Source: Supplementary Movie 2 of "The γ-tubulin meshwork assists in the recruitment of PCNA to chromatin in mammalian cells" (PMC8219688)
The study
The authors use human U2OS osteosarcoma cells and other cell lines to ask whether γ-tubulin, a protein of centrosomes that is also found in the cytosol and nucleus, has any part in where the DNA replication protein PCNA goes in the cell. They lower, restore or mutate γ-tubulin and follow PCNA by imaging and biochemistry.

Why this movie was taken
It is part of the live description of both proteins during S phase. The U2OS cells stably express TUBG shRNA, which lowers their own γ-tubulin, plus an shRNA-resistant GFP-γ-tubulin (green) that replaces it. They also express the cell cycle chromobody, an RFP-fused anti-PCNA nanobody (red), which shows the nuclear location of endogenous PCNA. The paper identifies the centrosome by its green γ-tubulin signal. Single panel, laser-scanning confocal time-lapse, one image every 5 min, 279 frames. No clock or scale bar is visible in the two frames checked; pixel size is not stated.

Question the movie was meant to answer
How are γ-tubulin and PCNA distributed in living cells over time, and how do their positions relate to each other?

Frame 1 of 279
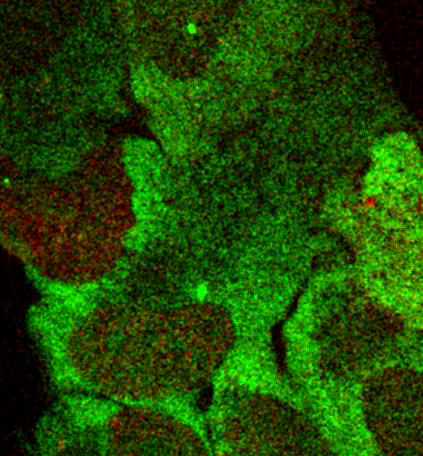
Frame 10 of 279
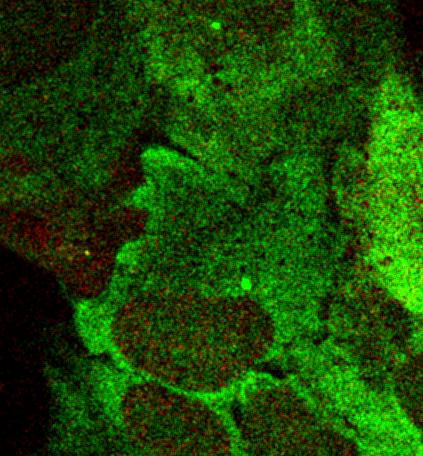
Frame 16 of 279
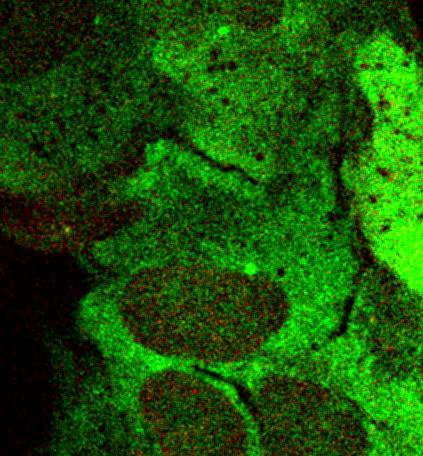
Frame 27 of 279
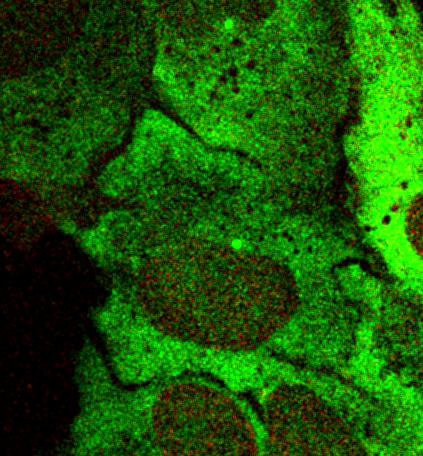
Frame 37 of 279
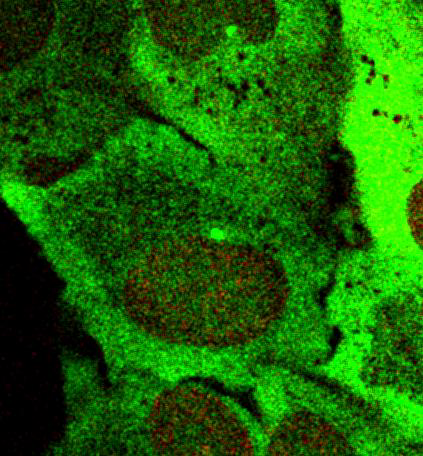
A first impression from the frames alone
The cell with least GFP-γ-tubulin carries chromobody throughout, without a visible nucleus: a possible accidental depletion control. Seen: this cell has little GFP-γ-tubulin and spread chromobody with no nuclear boundary, while neighbours with GFP confine chromobody to nuclei. It retreats until only a small patch is left by frames 37-44. Inference: if it keeps the shRNA but has lost the GFP rescue, it would be depleted of γ-tubulin, and the spread chromobody would bear directly on whether γ-tubulin affects PCNA location. Alternatives are a section missing the nucleus, excess unbound chromobody, an anucleate fragment or an unhealthy cell.

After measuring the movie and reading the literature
Dim-green cell is not a γ-tubulin depletion control
One cell at the edge of the movie is filled with the red PCNA probe and has little green γ-tubulin, but up to three of four measured greener neighbours also spread the probe through the cell, and one of them later moved it into its nucleus without gaining green, so low γ-tubulin need not be the cause.

In the first two hours a cell at the left edge looks red where its neighbours look green. Had it lost its GFP-γ-tubulin rescue, and could it show by accident what PCNA does without γ-tubulin? The decisive tests, γ-tubulin staining and a view of its nucleus, cannot be run on this movie. What can be tested is whether greener neighbours differ.

The patch is real, in one cell. In frames 1-3 its red is 55-61 grey levels, about three times the central cell's cytoplasm, and its green is 34-37, the lowest cytoplasm measured. Arms between neighbours mark it as cytoplasm, and it shrinks to a sliver by frame 31. Leakage from green cannot make it red.

The contrast fails. The patch is not GFP-free; the upper-left cell has slightly more green yet one-third of the red. Of four GFP-positive neighbours measured, three have nuclear/cytoplasmic red near 1 and one, the central cell, confines it at 2.3-2.9. Against this, if every red count in the central cell's bright rim were leakage, the brightest-green cell would correct to about 1.8, leaving two of four near 1 (arithmetic on). Lower-edge nuclei look confined and were not measured. The best control is the top cell: from frame 32 to 150 its ratio rises from 0.99 to 2.46 while its green stays level and then falls slightly. That fits cell-cycle progress, but it is one cell with hand-placed boxes, and the phase is inferred.

'No nucleus' is also doubtful. A GFP-poor area that keeps red reaches the left edge, as a nuclear tip might. Red and green fade largely together, as expected if the lamella thins or leaves the section.

Of three other movies, one, Movie 3, with unmutated γ-tubulin restored, has strong cytoplasmic probe and a lobe with no nucleus in view. Rescue level per cell is not visible there.

The nearest paper opened, PMC4440926, reports an unbound cytoplasmic haze and return to the cytoplasm after division; random-integration chromobody lines are uneven. The source paper reports the depletion effect in fixed cells and blots. A reviewer asked for live depleted cells, and the authors said such cells do not enter S phase. The edge cell was not seen in Fig. 5c or Supplementary Fig. 7; Supplementary Fig. 9 was not opened.

I conclude this is most likely an ordinary neighbour with low GFP and strong chromobody, cut by the frame. It neither supports nor refutes a role for γ-tubulin. Nothing new remains, only a caution: match cell-cycle phase before comparing probe ratios with GFP level.

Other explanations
1. Lost GFP rescue with shRNA kept, so γ-tubulin is depleted and PCNA stays cytosolic (~5%). For: lowest cytoplasmic GFP; the paper finds less chromatin PCNA after depletion. Against: GFP is still present; the upper-left cell with near-equal GFP has one-third of the red; the top cell is diffuse at G ~105. Needed test, γ-tubulin staining of this cell, cannot be run.
2. Nucleus outside the section or frame: compatible with the best explanation and probably part of it, so not scored apart. For: red-keeping, GFP-poor area reaching the edge. Against: it is small and unidentified.
3. Anucleate fragment or dying cell (~9%). For: it retreats and dims. Against: no blebbing or rounding seen; mostly constant R/G. Not excluded.
4. Autofluorescence or display scaling (~5%). Green leakage is excluded for this patch because its green is low. Diffuse autofluorescence is not excluded; a yellow punctum is present.
5. The patch is itself a nucleus (~1%). Against: concave outline, arms between neighbours.

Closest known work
Nearest, PMC4440926 (opened by keyword): zebrafish and HeLa PCNA chromobody. Same: weak cytoplasmic haze from unbound probe; return to the cytoplasm after division, with PCNA going back to the nucleus in G1. Differs: no γ-tubulin manipulation. Nothing is left as new beyond seeing the same behaviour in this cell line.
PMC6640688 (opened by keyword): randomly integrated, CMV-driven chromobody lines become uneven. Differs: other antigens (actin, β-catenin).
PMC8219688 (source, opened): γ-tubulin depletion lowers chromatin PCNA, by fixed-cell staining and blots; here, one live edge cell of unknown total γ-tubulin.
PMC5464964 (abstract only): tagged endogenous PCNA as cell-cycle reporter; no γ-tubulin.

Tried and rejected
Pixel regression of red on green for leakage: slopes 0.03 to -0.15 in the central cell, 0.17-0.24 in the right cell, where thickness confounds them; bright-GFP bins were used for an upper bound instead. Red-cell segmentation after about f31 jumped to other objects. The void area in a check was found by a low-green threshold, so its low green is partly built in; only its retained red is independent. Movie 4 (PIP mutant) has one main S-phase cell, nuclear with faint haze, and no γ-tubulin channel. Movie 1 has diffuse magenta outside the nucleus; it is an average projection and the paper's Methods describe background subtraction of images, so no ratio was taken. Lower-edge nuclei of the main movie were not measured. Literature search on γ-tubulin depletion and PCNA location gave the source paper as the only direct hit.

